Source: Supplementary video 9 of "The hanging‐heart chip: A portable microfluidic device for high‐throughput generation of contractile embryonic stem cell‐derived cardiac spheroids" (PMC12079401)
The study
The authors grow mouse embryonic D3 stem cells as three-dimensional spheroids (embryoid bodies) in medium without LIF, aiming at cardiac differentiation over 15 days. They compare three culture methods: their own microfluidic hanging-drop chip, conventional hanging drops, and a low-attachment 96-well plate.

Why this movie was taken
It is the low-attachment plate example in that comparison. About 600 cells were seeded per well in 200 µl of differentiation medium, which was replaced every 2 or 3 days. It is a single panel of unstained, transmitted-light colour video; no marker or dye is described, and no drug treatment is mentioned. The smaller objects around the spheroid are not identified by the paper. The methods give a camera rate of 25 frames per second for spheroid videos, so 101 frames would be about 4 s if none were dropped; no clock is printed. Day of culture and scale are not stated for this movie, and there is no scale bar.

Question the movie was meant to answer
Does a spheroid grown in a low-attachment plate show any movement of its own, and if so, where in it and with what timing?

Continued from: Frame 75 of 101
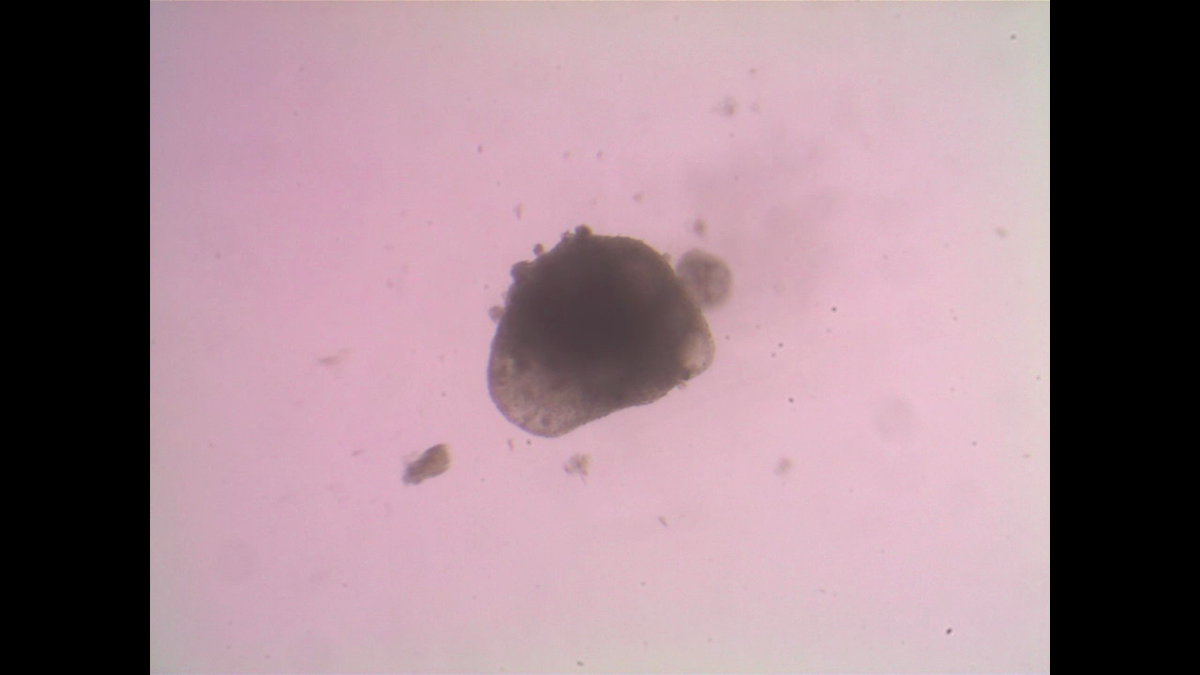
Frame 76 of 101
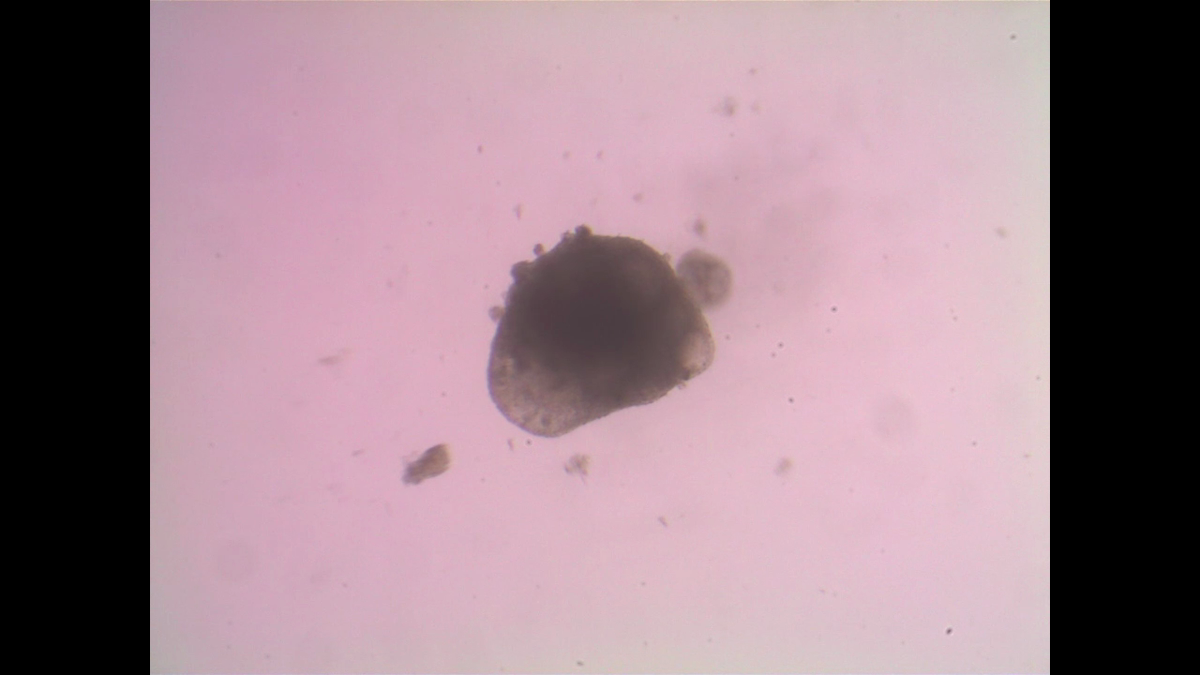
The embryoid body shows no movement across this single frame step, and the smaller lobe remains at its relaxed position. One step cannot distinguish a resting pacemaker from one whose beats fall between frames.

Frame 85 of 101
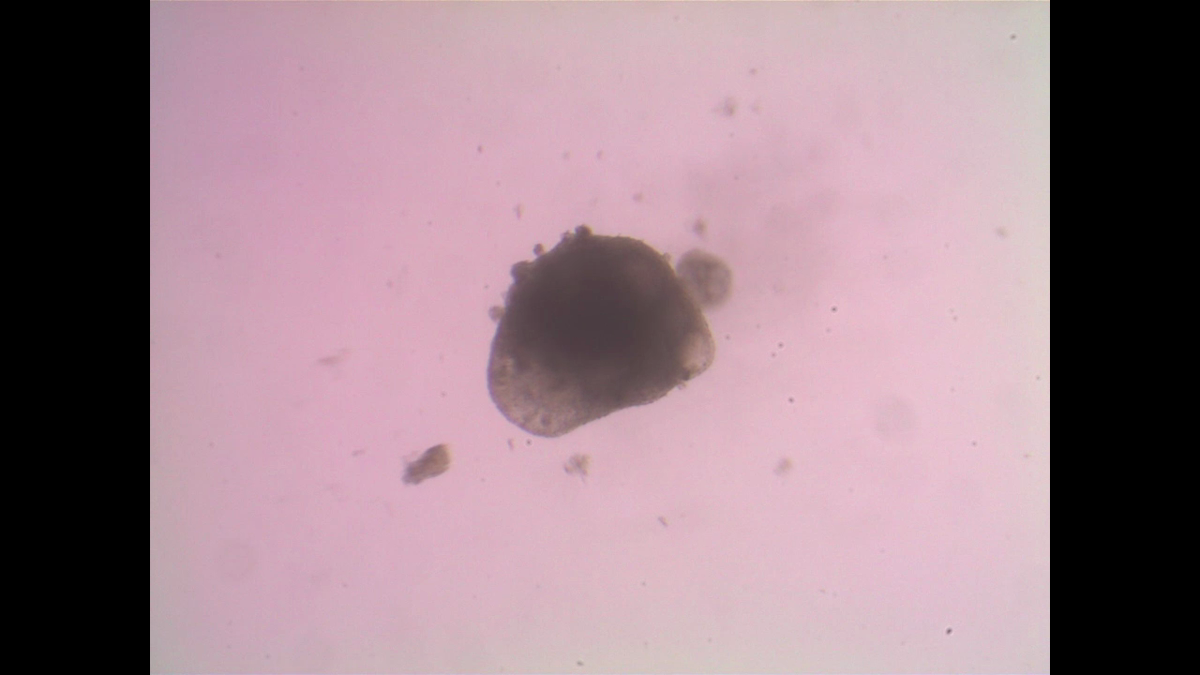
The quiet phase of the smaller lobe is ending. Its rim holds still until about frame 80 and then creeps outward on each frame to frame 85, by roughly 0.1% of the body's width, without falling back between frames. The crown and the larger lobe do not share the movement.

The movement is in the direction of the earlier bulges, so the same patch is probably involved. It may be a slow rise in tension, or each frame may be catching a repeated beat a little further into its contraction, which would make fast beating look like a slow shift. The second reading would mean that the patch had gone on beating unseen.

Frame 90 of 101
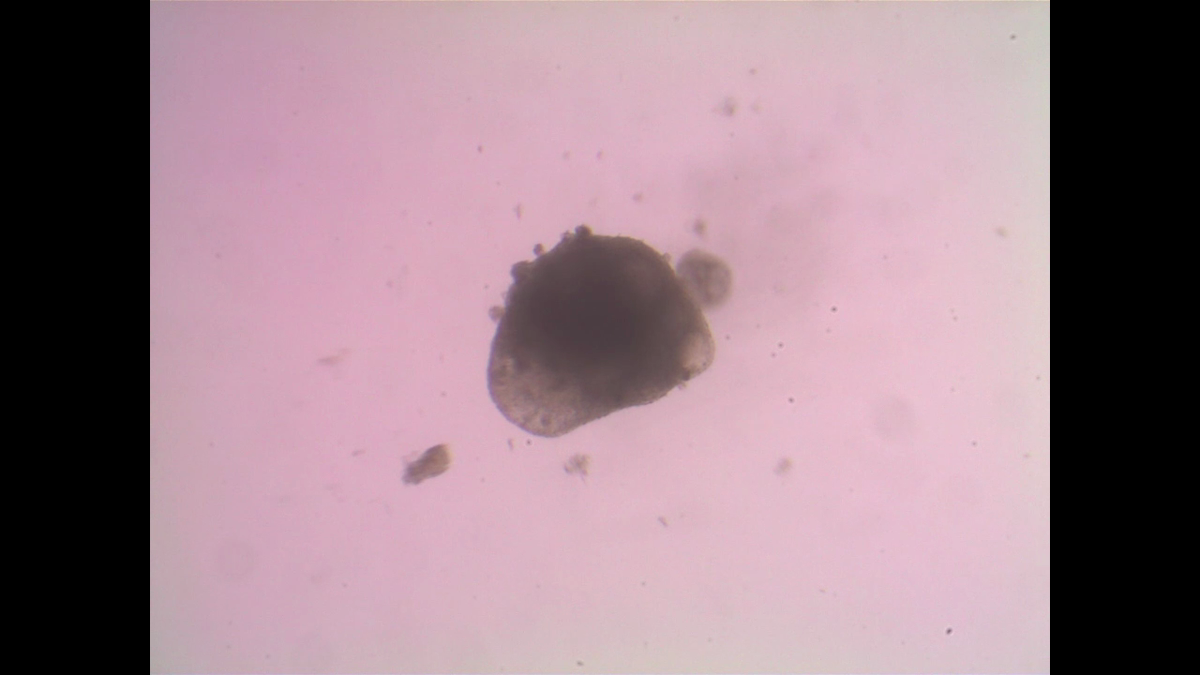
The contractile patch visibly beats again. The rim of the smaller lobe is pushed out at frames 87 and 89 and springs back at frames 88 and 90, with the second bulge larger. The edge of the body just above the lobe, beside the rounded body, appears to shift slightly inward as the lobe goes out, while the crown and larger lobe stay still.

That opposite motion suggests, without proving it, that the shortening cells lie in or near this flank and displace the soft lobe. Beats now land on odd frames, whereas in the earlier trains they landed on even ones. A beat interval that is not exactly two frames would slide across the recorded moments in this way, and so would a pacemaker that stopped and restarted.

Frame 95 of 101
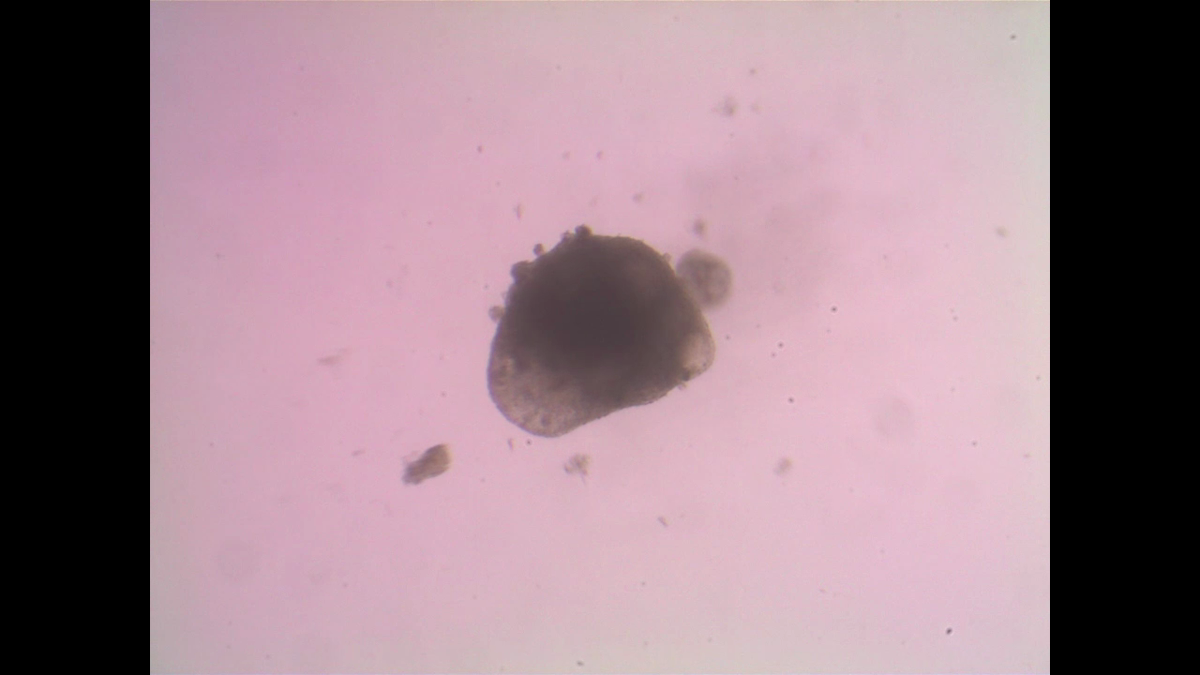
The beats of the smaller lobe grow. It is pushed out at frames 91, 93 and 95 and returns almost fully to its relaxed position at frames 92 and 94, reaching about a quarter of a percent of the body's width. The small cell attached to its underside moves with it, and the free particles beside it do not.

The rhythm is again one beat per two frames, so the same or a similarly paced pacemaker drives this run. The growth may be recruitment of coupled cells, or recording closer to the peak of each twitch.

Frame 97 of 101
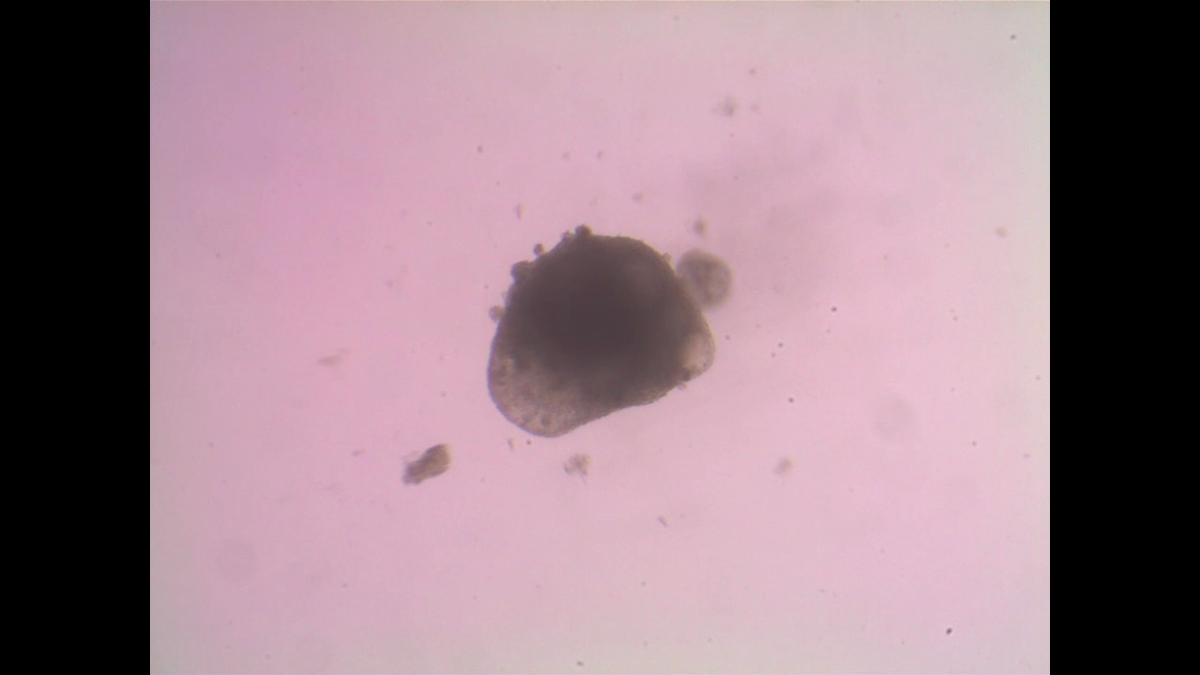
The smaller lobe goes through one more beat here: it is relaxed at frame 96 and bulges at frame 97 by about 0.3% of the body's width, as far as in the strongest early beats. The larger lobe and the dark spots within it keep their places.

The full recovery of beat size after the long quiet phase argues against lasting fatigue or damage of the contractile cells. They either rested or kept beating between the recorded moments.

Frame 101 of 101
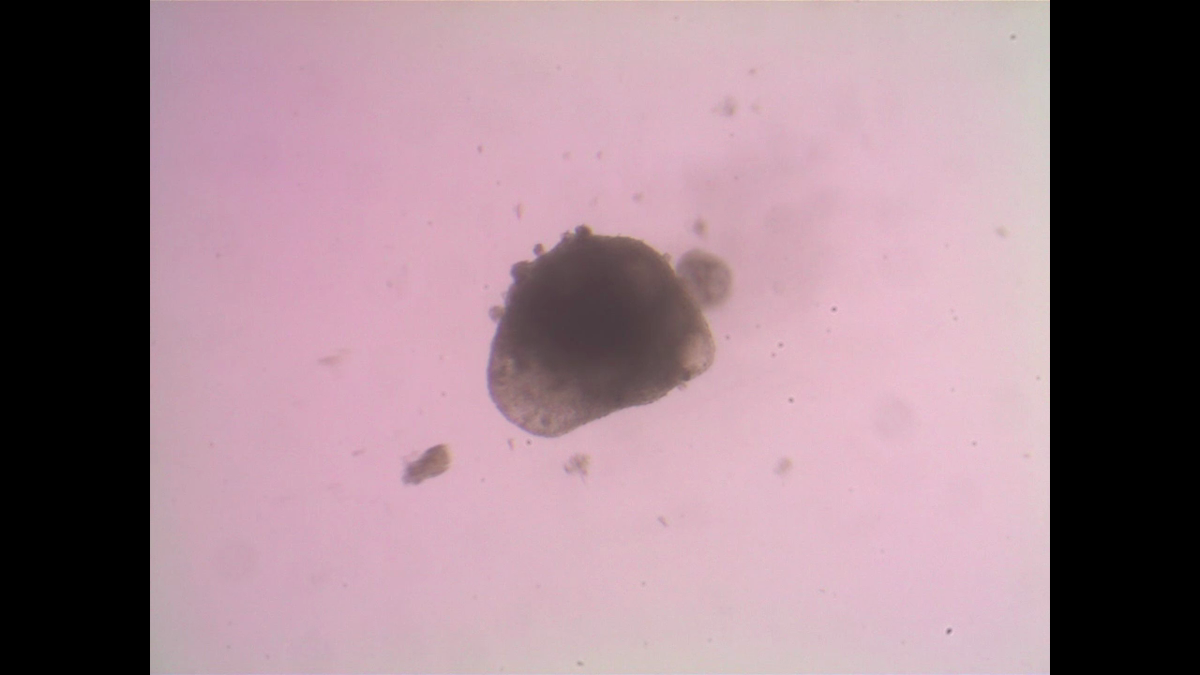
The embryoid body ends the movie still beating: the smaller lobe is relaxed at frames 98 and 100 and bulges at frames 99 and 101, while the crown and the larger lobe stay in place.

For the question asked, this body does move by itself, weakly and in one place, the smaller lobe and the flank beside it. The clear movements come in three runs separated by quiet phases, with one beat per two frames within a run. The true rate stays unknown: one beat per two frames at 25 frames per second would be implausibly fast, so the stored frames are probably further apart, and beats could then also be hidden between them. A recording at a known, faster rate would settle both rate and pauses, and a calcium dye or sarcomere stain could locate the heart cells. One clip of one body cannot show how well the low-attachment plate supports cardiac differentiation.

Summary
The system is an embryoid body of mouse embryonic stem cells, which adhere to one another because the well offers no hold. Without LIF such cells leave pluripotency, and in other work some become cardiomyocytes. Those cells depolarize spontaneously, let in calcium, shorten their sarcomeres and pass the signal through gap junctions, so that a patch twitches and pulls on its neighbours. From frame 1 this body had a dense, opaque core, two pale lobes on one side, small cells or clumps clinging to the crown, and a rounded body at its flank. The smaller lobe beat. Its underside bulged outward by up to about 0.3% of the body's width and returned on the next frame, on every second frame from 4 to 10, again from 18 to 34 with faint remnants to frame 40, and from 87 to 101. It was at rest in frames 11 to 17 and from about 41 to 80, and crept slightly outward before the last run. The crown, the larger lobe and the free particles did not share the rhythm, so cells in or near the smaller lobe made the force. They are probably cardiomyocytes, though nothing in the movie marks them.

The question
Yes, this body shows movement of its own, small and confined to the smaller lobe, with perhaps a slight opposite shift of the flank just above it. The movie answers the place clearly and the timing only partly. Within each run there was one visible beat per two frames. At 25 frames per second this would be about 750 beats per minute, whereas other mouse embryoid bodies beat at some 50 to 70 per minute (PMC5744947), and in another movie of this study one twitch spans about five frames. The stored frames are therefore probably further apart than 0.04 s, the movie probably lasts longer than 4 s, and no rate per minute can be given. The quiet phases may be true pauses or beats falling between frames. The switch from even to odd frames after the long quiet phase fits both. The opaque core could hide further weak contraction. One body cannot speak for the low-attachment method.

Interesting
First, the lobe bulges outward during each brief excursion, and its resting position is the inward one. Contracting cells in the neighbouring flank may squeeze or push a soft, perhaps fluid-filled lobe, so that the visible movement is passive there. Confidence is moderate for the bulge being the twitch and low for the place of the force. Calcium imaging together with fast video would test it, followed by staining for cardiac troponin.

Second, the two pale, smooth-rimmed lobes look alike, yet only one moves. They may be cysts, which other embryoid bodies form, or thinner tissue; the contractile patch may simply lie next to one of them. Confidence is low. Optical sections stained for laminin, E-cadherin and sarcomeric actinin would show cavities and muscle together.

Third, the mottled rounded body at the flank could be a second small aggregate, a detached bud or a body beginning to fuse. It does not visibly follow the beats of the lobe beside it, and it is less sharply focused, which suggests weak attachment or mere overlap in projection. Confidence is low. A focal stack would test contact, and imaging over hours would reveal fusion or separation.

